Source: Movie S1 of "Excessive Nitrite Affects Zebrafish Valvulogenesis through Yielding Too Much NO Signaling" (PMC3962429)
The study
The authors raise zebrafish embryos in water containing sodium nitrite at different concentrations, usually from 10 hours post fertilization (hpf), and compare their development, mainly of the heart, with that of control embryos given the same amount of sodium chloride instead.

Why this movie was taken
It is the untreated control for a companion movie of nitrite-exposed larvae, and is part of the general check of body form and behaviour. It shows a group of control larvae at 76 hpf, without nitrite, lying in a dish and seen at low magnification in transmitted light. A metal needle is used to give mechanical stimuli. There is a single panel, with no fluorescent marker; dark areas are natural contrast and pigment. The file has 87 frames; no clock or scale bar is visible in the frames supplied, and the frame interval and scale are not stated.

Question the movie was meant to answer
What do control larvae at this age do, if anything, before and after being touched with the needle?

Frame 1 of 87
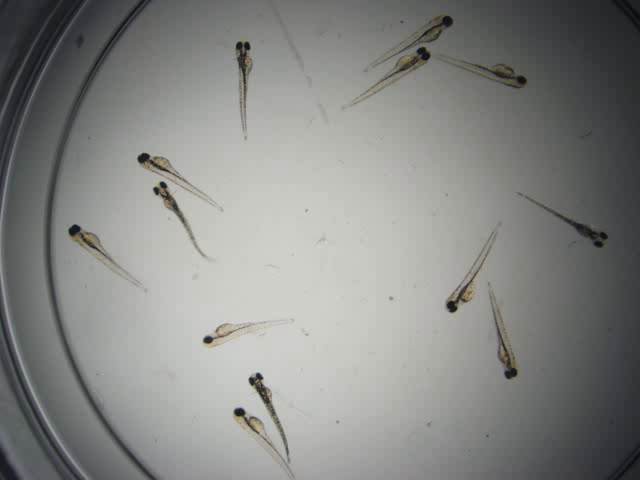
These are thirteen zebrafish larvae just past hatching age, each carrying a complete touch-to-escape circuit. In zebrafish of this age generally, trigeminal neurons in the head and Rohon-Beard neurons in the trunk sense touch in the skin. They excite hindbrain reticulospinal cells, including the Mauthner pair, and spinal interneurons. Motor neurons then contract the muscle on one side while the other side is inhibited, so the body bends sharply, and alternating tail beats carry the larva away. The needle will test this whole chain, from skin to muscle, in animals that never met nitrite.

Body form looks normal at this magnification: trunks are mostly straight, eyes are densely pigmented, melanophores line the body, and a modest yolk remains as fuel, without obvious swelling around the heart. Most larvae lie on their sides, showing the yolk in profile, while a few are back-up with both eyes visible. Side-lying is common before the swim bladder inflates, usually around day four or later, so it need not mean illness; no gas-filled bladder can be made out here.

The needle is not yet in view, and no larva is caught in a strong escape bend. One back-up larva near the wall already curves its tail and may be in mid-swim; most of the others look still, but a single frame cannot prove rest.

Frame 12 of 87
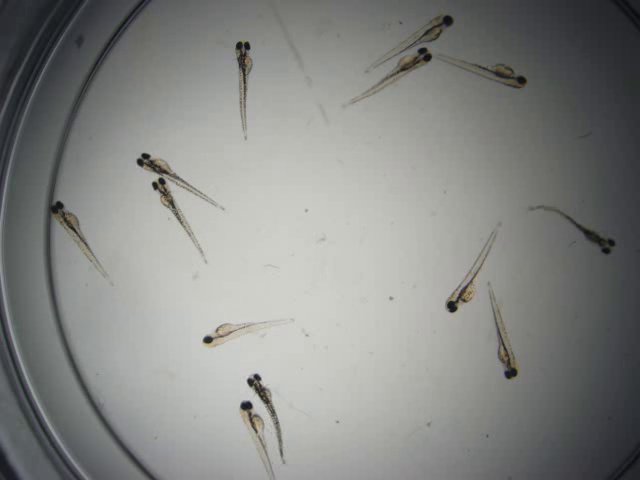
Nearly half the larvae move without being touched, so their spinal swimming circuits are being switched on from within or by cues other than the needle, which is still absent. The larva nearest the wall advances headfirst by almost a third of a body length until its snout meets the dish edge, its tail bending and straightening as it rolls until both eyes show. In the pair beside it, the back-up larva bends its tail strongly and then straightens, while its side-lying partner rolls toward back-up with small tail flicks. In the lower pair, the back-up larva swings its tail from side to side almost in place, and its partner turns to lie more nearly parallel to it. The far-side larva joins late, bending its tail to one side and then the other with little travel. The remaining seven stay still.

Such modest bends, mostly toward the tail, resemble slow swimming more than a Mauthner-type escape. Sustained spontaneous swimming in zebrafish generally appears only at about days four to six (PMC4849578), so short, weak bouts fit this age. Brainstem drive probably recruits the left-right alternating spinal networks. Balance reflexes may contribute to the rolls, but in older larvae the resting righting bend needs gas in the swim bladder (PMC10006170), so swimming itself may do more of the turning here. Passive drift is unlikely, since debris and seven larvae stay put, though a faint vibration could have prompted some movement.

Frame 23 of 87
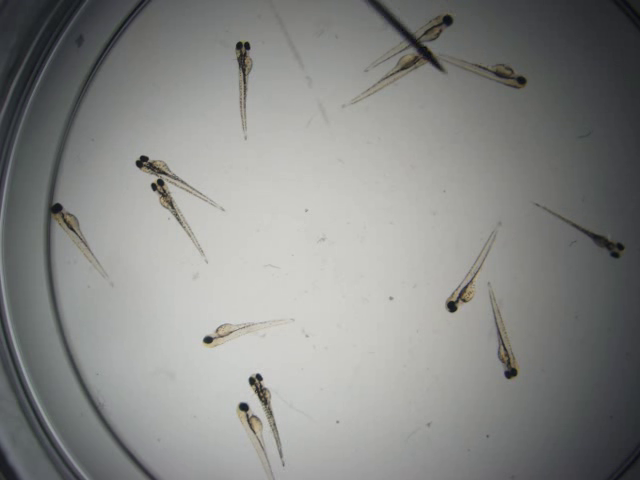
The needle's arrival triggers no escape in any larva, whether they see it or feel the water it moves, and the bouts already under way die out. The far-side larva ends its swim: its bent tail straightens after it gains a little headward ground. The back-up member of the lower pair keeps swinging its tail from side to side almost in place, and the swings weaken by the last frames. Both bouts began before the needle came into view, so these spinal rhythms probably stopped on their own. The larva at the wall has rolled back onto its side, as expected if balance is weakly held between bouts without an inflated bladder.

The needle first passes out of focus, above the animals, then comes down across the cluster of three, lying over one larva's trunk and head and then, sharply focused, over the middle larva's head. None of the three has bent or moved away. Contact cannot be confirmed from above, so this is not a failed touch response. Zebrafish vision and the lateral line are only starting to work around day three, which may explain why the approach alone has little effect.

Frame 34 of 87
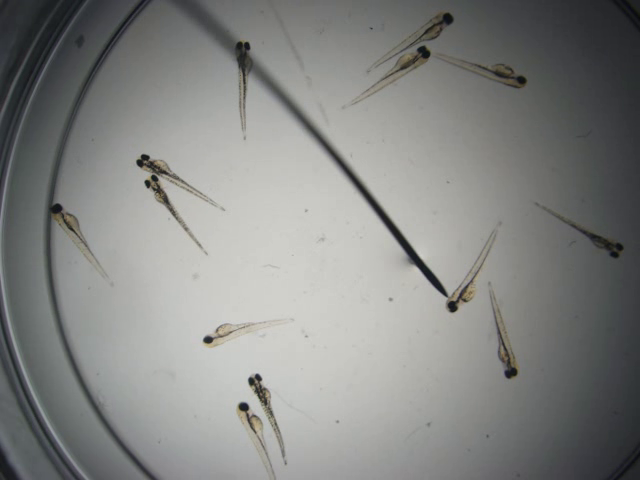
The larvae still show no escape, but two make small movements while the needle works among them. One of the back-up pair beside the wall larva swims briefly: its tail bends to one side, flicks near the tip and straightens within a few frames, leaving it a small fraction of a body length farther headward. It is far from the needle and its close partner stays put, so a spontaneous bout is likely, though water movement as the needle returned could have contributed.

In the cluster of three, the larva whose tail the needle tip passes curls the very end of that tail, which only partly unfolds afterward, while its head keeps its place. The tip had lain over this tail before withdrawing and then came down just beside its end, so Rohon-Beard input could have driven a weak local contraction. The hook points the way the needle is travelling, however, so dragged water could equally have folded the thin fin. The needle then crosses the middle larva's tail tip, and neither it nor the third larva responds.

The needle now reaches the head of a side-lying larva near the dish centre, where trigeminal endings would sense touch. Its trunk is still straight. Contact looks probable but may have only just begun, so the lack of a bend does not yet show a missing response. In restrained larvae of three to four days, a head stimulus evoked a turn within about 17 to 29 milliseconds (PMC6449028).

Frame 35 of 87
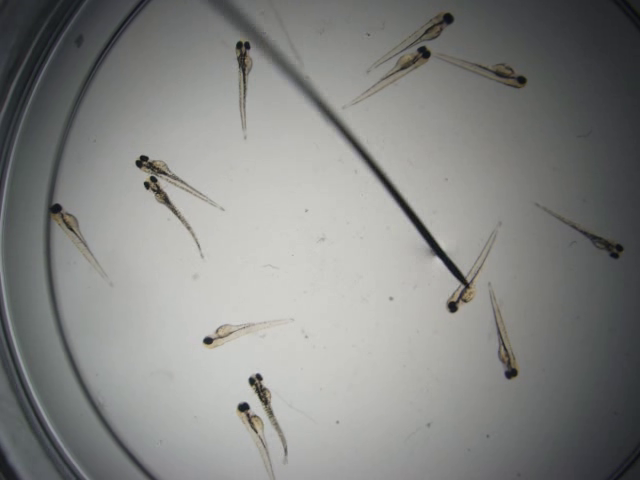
The targeted larva still shows no escape as the needle tip slides from beside its head onto its trunk near the yolk. Its head stays in place, its trunk remains straight, and the needle neither pushes nor visibly dents it. The tip may therefore still lie just above the skin, so the contact I called probable in the last note is now less certain. If it is touching, trunk skin at this level would normally report through Rohon-Beard neurons, but the input may be below the threshold for firing the escape circuit. With the frame interval unknown, a response that has not yet begun also remains possible.

Meanwhile, one of the back-up pair near the wall curves its tail without appreciable travel. Far from the needle tip, this is probably another weak spontaneous activation of spinal motor circuits, though water movement cannot be excluded. Most other larvae hold position, so there is no group startle.

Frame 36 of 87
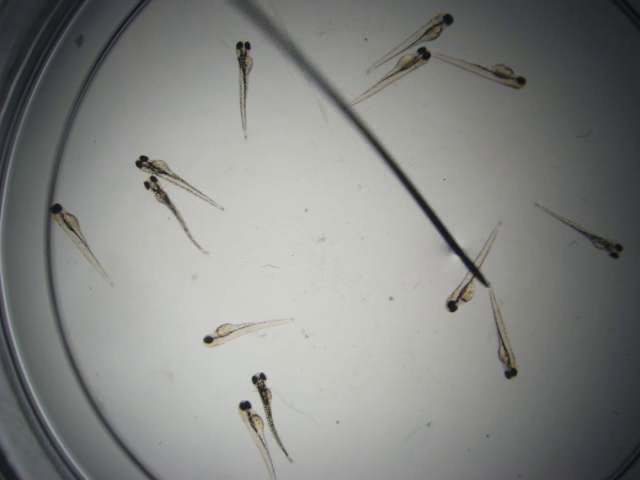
The side-lying larva still makes no escape. The needle crosses its trunk and the tip ends up beyond it, yet the body stays straight and is not pushed, dragged or dented. A shaft pressing on a small, unanchored larva should have shifted it, so the needle probably passes just above the skin. That favours the explanation that its touch neurons were barely stimulated, if at all, over a failure in hindbrain, spinal cord or muscle.

The tip now lies at the tail end of the neighbouring larva, which remains straight. If it makes contact, Rohon-Beard endings in the tail skin would carry the signal. In zebrafish larvae generally, tail touch often drives forward swimming rather than the strong turn evoked by head touch.

Far from the tip, the back-up larva near the wall changes its tail curve again without travelling, and one in the lower pair shifts slightly. These are probably weak spontaneous movements, though stirred water could contribute.

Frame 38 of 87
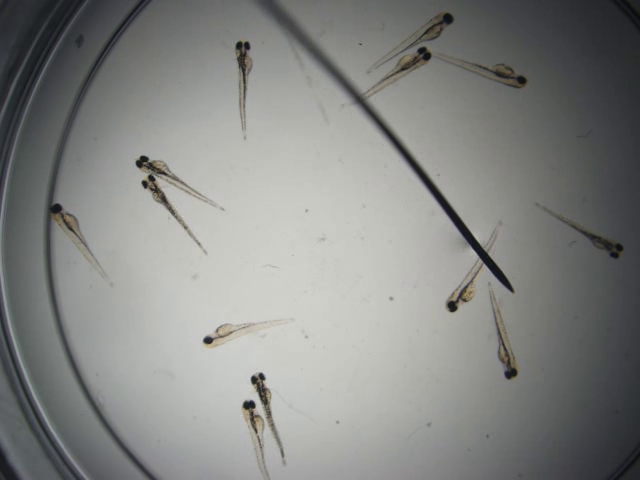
The two larvae nearest the needle tip still do not fire an escape. The tip slides past the neighbour's tail end into open water, and that larva stays straight and in place, as does the side-lying one whose trunk the shaft still crosses. Neither is pushed, so the tail contact I considered in the last note probably did not happen. Their Rohon-Beard neurons were most likely not driven to threshold, and touch sensitivity is still untested.

Motor circuits are active elsewhere. The back-up larva near the wall holds its tail curved, then straightens it with almost no travel, as expected when a brief one-sided muscle contraction ends. In the lower pair, one larva rolls from its side until both eyes show, while its partner's tail swings slightly. Muscle activity, perhaps with a vestibular righting reflex, could produce the roll. The pair moving together may reflect a nudge or water stirred by one of them, but two spontaneous bouts are also possible.

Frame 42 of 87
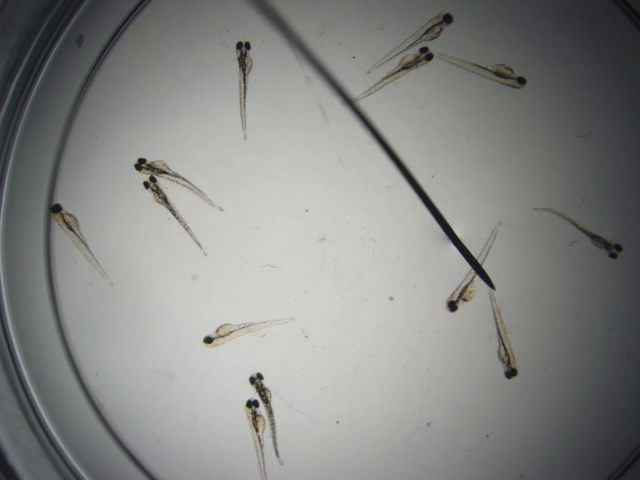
The larvae keep producing brief, low-amplitude bends, but none where the needle points. The far-side larva stays straight until the latest frame, then bends its tail, especially near the tip, while its head holds position. It lies about a body length from the needle, so this is probably a spontaneous one-sided contraction of tail muscle, though stirred water could contribute. In the pair near the wall, one partner's tail curves more than once with almost no travel. The lower pair still shifts slightly, with tail curvature changing.

The middle larva of the cluster of three rolls a little toward back-up, so its eyes separate, while its head keeps its place and the shaft overlies the end of its tail. A weak trunk contraction, a touch on the tail or stirred water could each tip a larva that balances poorly.

The needle draws back until its tip reaches the tail end of the neighbouring larva, which remains straight and unmoved, as does the side-lying larva beneath the shaft. A halo moving with the shaft near its tip may be where the metal enters the water. If so, the shaft behind it is in air and cannot touch larvae below. Tail contact is again possible but unproven, so the missing escape still says little about Rohon-Beard sensitivity.

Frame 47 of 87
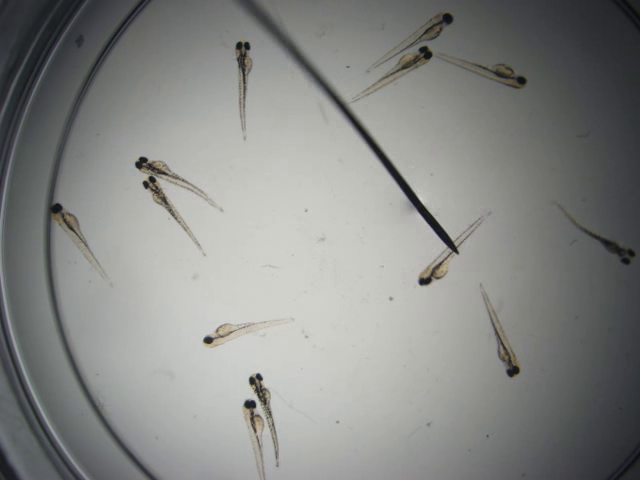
The needle now almost certainly touches the side-lying larva, yet the larva shows no escape bend. As the needle withdraws, the larva slides broadside with its trunk straight, its head end shifting more than its tail. By the last frames it moves in step with the tip, which lies across the trunk behind the yolk. Swimming would carry it headfirst, so this is probably passive drag, although water pulled by the needle could contribute; the neighbour's tail also swings slightly the same way while its head stays put.

My earlier reading that the needle passed above the skin no longer holds for this moment. Rohon-Beard endings here are probably being pressed, but slow, gentle pressure may not fire enough of them to trigger a bend, and a brief flick between frames could be missed.

The far-side larva, untouched, bends and straightens its tail and advances headfirst a small part of a body length, so its spinal swimming circuit is working.

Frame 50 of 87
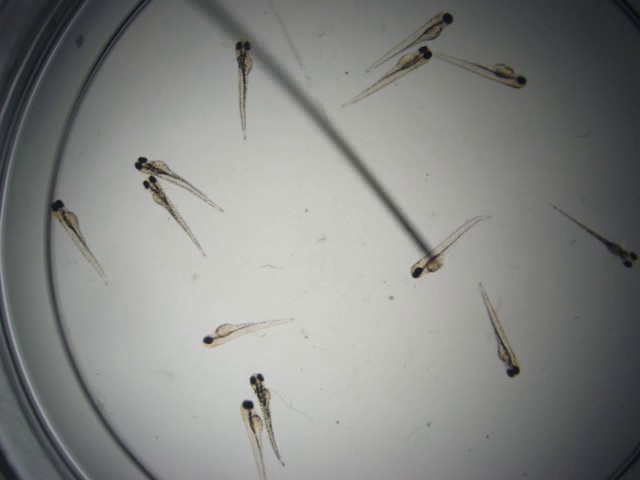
The side-lying larva under the needle now bends, its first possible response to touch, but it makes no escape. Its trunk was straight while being dragged. Its tail then begins to curve near the end, and the curve deepens as the needle moves across the trunk. The head continues slightly broadside rather than headfirst. Water drag on a flexible tail and pressure on the trunk could produce this shape passively. However, the curve remains after the needle blurs as it lifts away, so weak muscle contraction, perhaps driven by Rohon-Beard input, is also plausible. A C-shaped turn followed by rapid swimming is absent, though one could fall between frames.

The untouched far-side larva bends its tail strongly and straightens it by the next frame with little travel, continuing its earlier activity. In the lower pair, one larva rolls back onto its side while its partner's tail swings. Motor circuits therefore remain active, whereas the cluster of three and most others stay put: one larva's contact has not spread into a group startle.

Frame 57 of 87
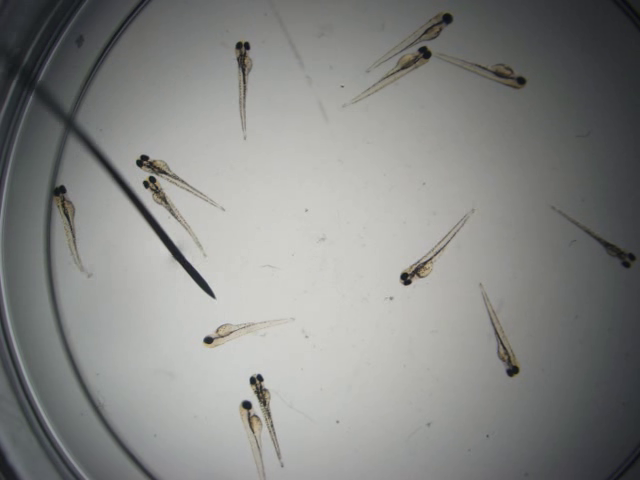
The larva that was dragged now swims slowly under its own power, which tips the uncertain bend of the last note toward muscle contraction. With the needle gone, its tail straightens, curves again and straightens, while it creeps headfirst about a tenth of a body length and rolls until both eyes show. Delayed drive from Rohon-Beard touch input could have started this bout, but it is weak and resembles the spontaneous swimming of untouched larvae. It shows that the spinal circuit and muscle work, not that touch triggered an escape.

The needle then sweeps across the back-up pair near the wall, and neither escapes or is displaced. The nearer one's tail looks bowed beside the shaft in one frame, then straight. Refraction where the shaft enters the water could cause this, so contact is unproven.

The wall larva also rolls back-up and advances along the dish edge with a curved tail, in a bout that began before the needle neared it.

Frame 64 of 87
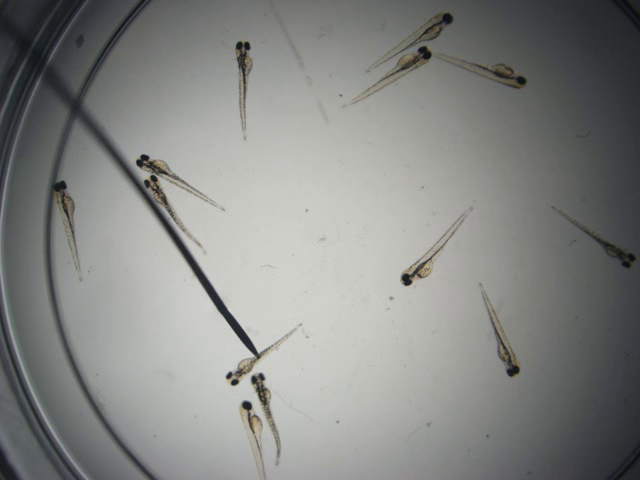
The needle now clearly presses a second larva, the side-lying one next to the lower pair, and the touch draws no escape. The tip meets its trunk just behind the yolk. The larva is then pushed broadside ahead of the metal, its head swinging farther than its tail tip, and rolls until both eyes show. Off-centre pressure probably causes most of this, because the trunk stays nearly straight and travel follows the needle; a righting reflex could add to the roll. Rohon-Beard endings here must be deformed, so missed contact no longer explains the silence. Slow pressure may excite the escape circuit poorly, its threshold may be high, or a brief bend fell between frames.

In the lower pair, the larva beside the pushed head curves its tail in the latest frame, perhaps nudged or stirred by water. One of the back-up pair beside the shaft also bends its tail without travelling. The wall larva straightens, ending its bout.

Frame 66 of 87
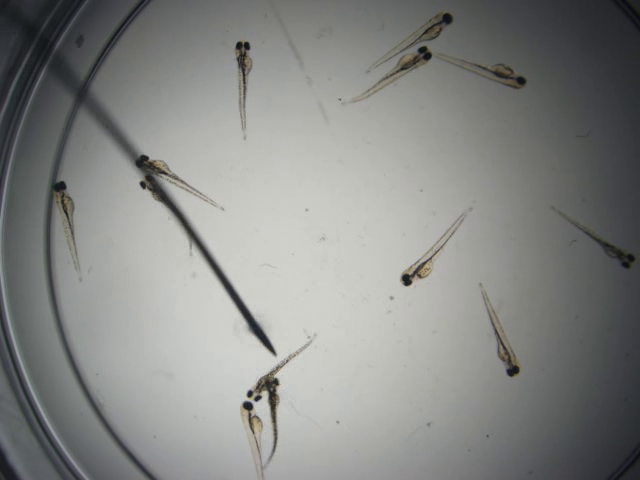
The pressed larva still makes no escape, and its further movement is again mostly passive. It is shoved broadside into the lower pair until it overlaps its neighbour's head, its trunk nearly straight and its tail trailing. When the tip finally separates from its body, it does not swim away. If Rohon-Beard neurons fired, their drive apparently did not reach the escape threshold here, though a very brief bend could fall between frames.

The neighbour is now probably touched by another fish rather than by metal. Its head shifts and its tail curves more deeply toward its partner. A mechanical shove or a weak one-sided contraction, perhaps through trigeminal input, could do this, but its tail was already curved and it does not flee.

In the pair near the wall, the nearer larva's tail swings against the direction of the shaft sweeping over it. Direct pushing would not readily produce that, so active bending is plausible, although distortion around the shaft could contribute. Distant larvae mostly hold still, so no alarm spreads.

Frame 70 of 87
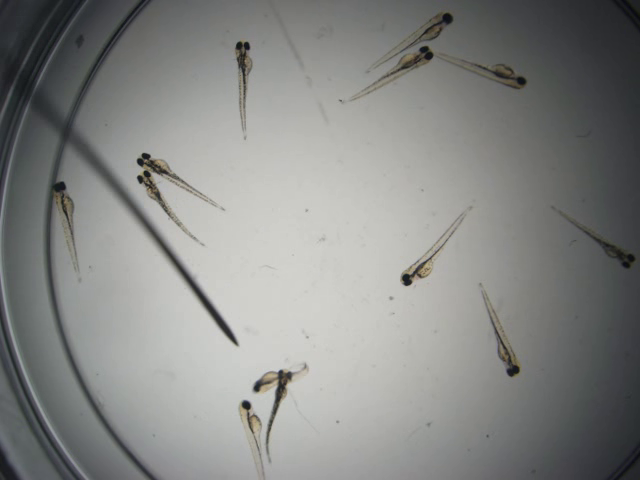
The pushed larva now bends actively, giving the strongest sign yet that touch can drive its motor circuits. One frame after the tip has separated, its trunk curves sharply, a shape the withdrawing metal cannot impose. The bend remains or recurs over the next frames, then the larva rolls onto its side with its tail tip curled. My last note closed too early in saying its drive had stayed below threshold.

Rohon-Beard input from the needle is a plausible trigger, but so is trigeminal input from its head meeting its neighbours. Its head blurs in the first bent frame, as it would in a fast turn or if lifted out of focus, so that frame could hold an escape-like bend. A Mauthner-type bend should be over within tens of milliseconds, however, so the posture that follows looks more like slower thrashing, and no escape results. The crowded neighbours may block its progress. The neighbour it overlaps shifts its head slightly, probably jostled.

In the pair near the wall, the nearer larva reverses its tail curve from one side to the other as the shaft clears it. The reversed curve is seen with no metal over the tail, so real left-right bending, perhaps a weak swim, is likely. The shaft may exaggerate the shapes seen beneath it, and whether it touched the larva is unproven. Distant larvae stay still.

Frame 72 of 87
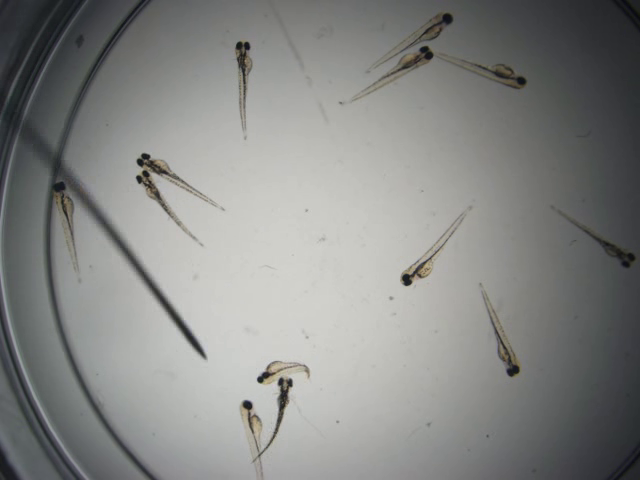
The pushed larva keeps contracting after the needle has left it, so its motor circuits are sustaining a bout instead of firing one fast escape. Its trunk arches sharply and both eyes come into view, then the trunk partly unbends while the tail tip stays hooked. It gains almost no distance. Lingering drive from the needle's touch could explain this, as could fresh contact with its neighbour.

That neighbour slides tailward out from under it, probably shoved by the thrashing, since swimming would carry it headfirst. Its tail then curves strongly toward its partner. Because the curve deepens after the heads have separated, active one-sided contraction is likely, perhaps triggered by trigeminal touch.

In the pair near the wall, the nearer larva bows its tail to one side and then more weakly to the other, with the shaft clear of its body. This continues its left-right bending in the open, as expected of alternating spinal output, and no refraction is needed to explain it. Other larvae hold still.

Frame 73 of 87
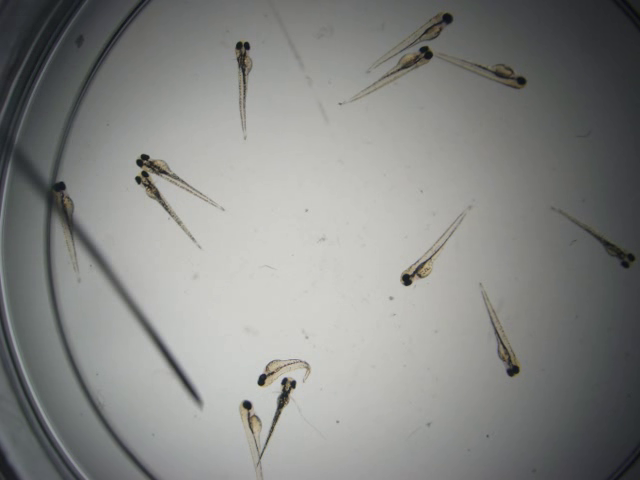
Two larvae not under the needle relax together, while the larva the needle pushed is still contracting. That larva keeps its trunk arched and its tail hooked as it rolls slightly back toward its side, with almost no travel. Since the metal is well away, its spinal motor neurons are probably still driving one side, though bending this prolonged does not propel it and is not an escape.

Its neighbour's tail unbends from a strong curve to nearly straight in one frame, with only a slight headward shift. This fits one-sided muscle relaxing, perhaps helped by contraction of the other side, and supports an active bend over a passive shove.

The nearer larva of the back-up pair also loses its remaining bow. One straight frame could be the end of its bout or only the midpoint between opposite bends.

The blurred shaft now crosses the wall larva without shifting or bending it, so contact is unlikely and its silence does not test touch. The distant larvae stay still.

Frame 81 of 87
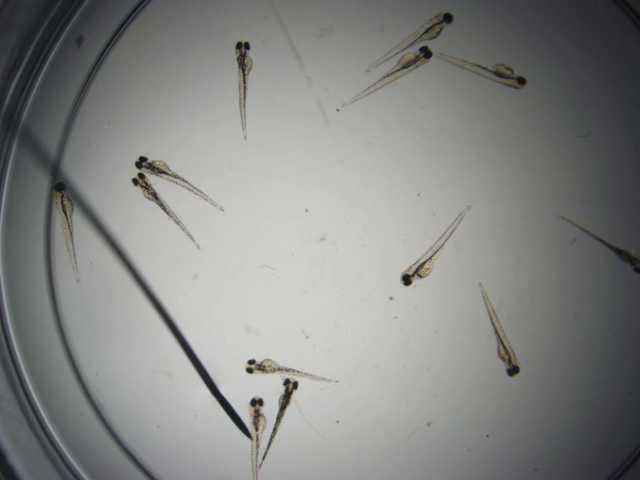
The pushed larva's long contraction gives way to a last weak swim and righting, so its spinal motor drive is probably winding down rather than building into a delayed escape. The hooked trunk is held for one more frame, then opens as the larva rolls until both eyes show. The trunk does not simply relax: the tail tip turns the other way, then the trunk arches again just behind the yolk before it ends almost straight. Such returning bends fit slow tail beats, and the larva gains only a little headward distance. A vestibular righting reflex may contribute to the roll.

The nearer larva of the back-up pair also bends its tail again more than once, then straightens by the end. Over this bout it has crept headfirst about a tenth of a body length. The far-side larva curves and straightens its tail while advancing headfirst. Both lie away from the needle tip, so these are probably spontaneous bouts.

The needle dips into the water and nears the side-lying member of the lower pair. This larva rolls back-up and shifts slightly away before the tip clearly meets it. Water pushed ahead of the metal could turn it, or it could be righting itself. The tip ends against or beside its trunk, near the yolk, with no bend yet, but any contact is too recent to call Rohon-Beard input ineffective.

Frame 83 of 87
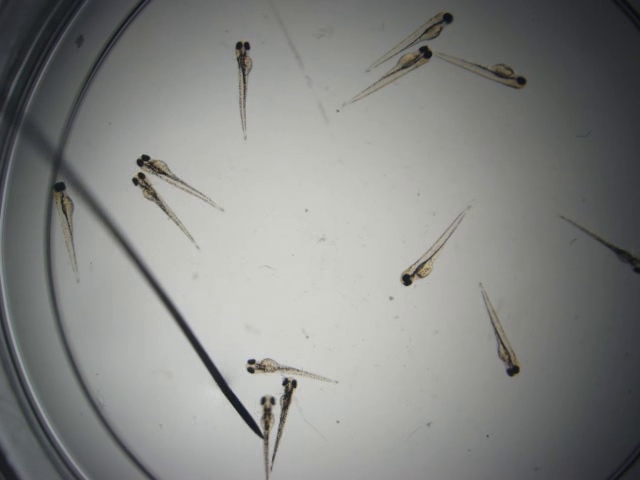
The larva under the needle tip is now almost certainly being touched, yet it shows no escape bend. Its head, trunk and tail shift broadside together in step with the tip, and its body stays straight, so the metal is probably pushing it; swimming would have carried it headfirst. It also finishes rolling back-up, probably through off-centre pressure, a righting reflex or both. Rohon-Beard endings in the trunk skin should be deformed here, but this slow push has not visibly recruited the bending circuit, although a flick between frames could be missed.

Its neighbour's tail swings away from the approaching body while its head stays put. Displaced water or a nudge could do this passively, though weak muscle contraction is possible.

In the pair near the wall, one larva's tail bows slightly and straightens with almost no travel, probably another spontaneous contraction. The far-side larva now rests, so its bout has ended.

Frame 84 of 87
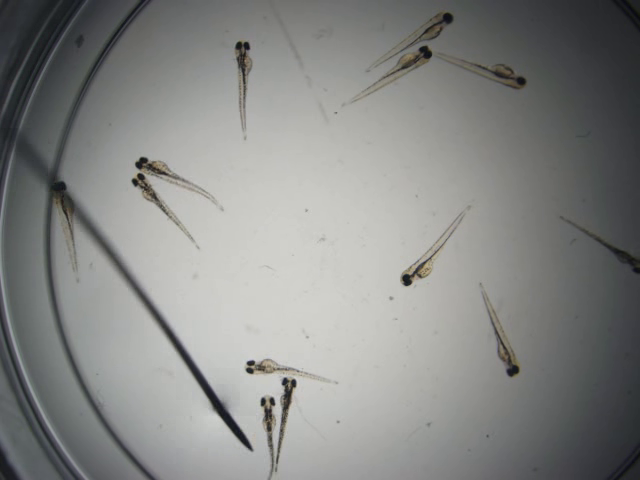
The touched larva's tail begins to bend just as the needle leaves it, possibly a weak motor response but still no escape. The tip pulls away from its trunk and its head keeps its place, while the tail goes from straight to a shallow bow, displaced away from the metal with the end turning back. Withdrawing metal would tend to draw water and tail toward itself, so one-sided muscle contraction, perhaps driven by Rohon-Beard input from the push, is plausible. The neighbour's tail swings slightly the same way, however, so a last shove or displaced water could account for both.

In the pair near the wall, the larva farther from the shaft curves its tail and shifts its head slightly sideways while its partner stays still. Nothing touches it, so this is probably another spontaneous contraction. The shaft now overlies the wall larva without moving it, probably from above. The larva thrashing earlier stays quiet.

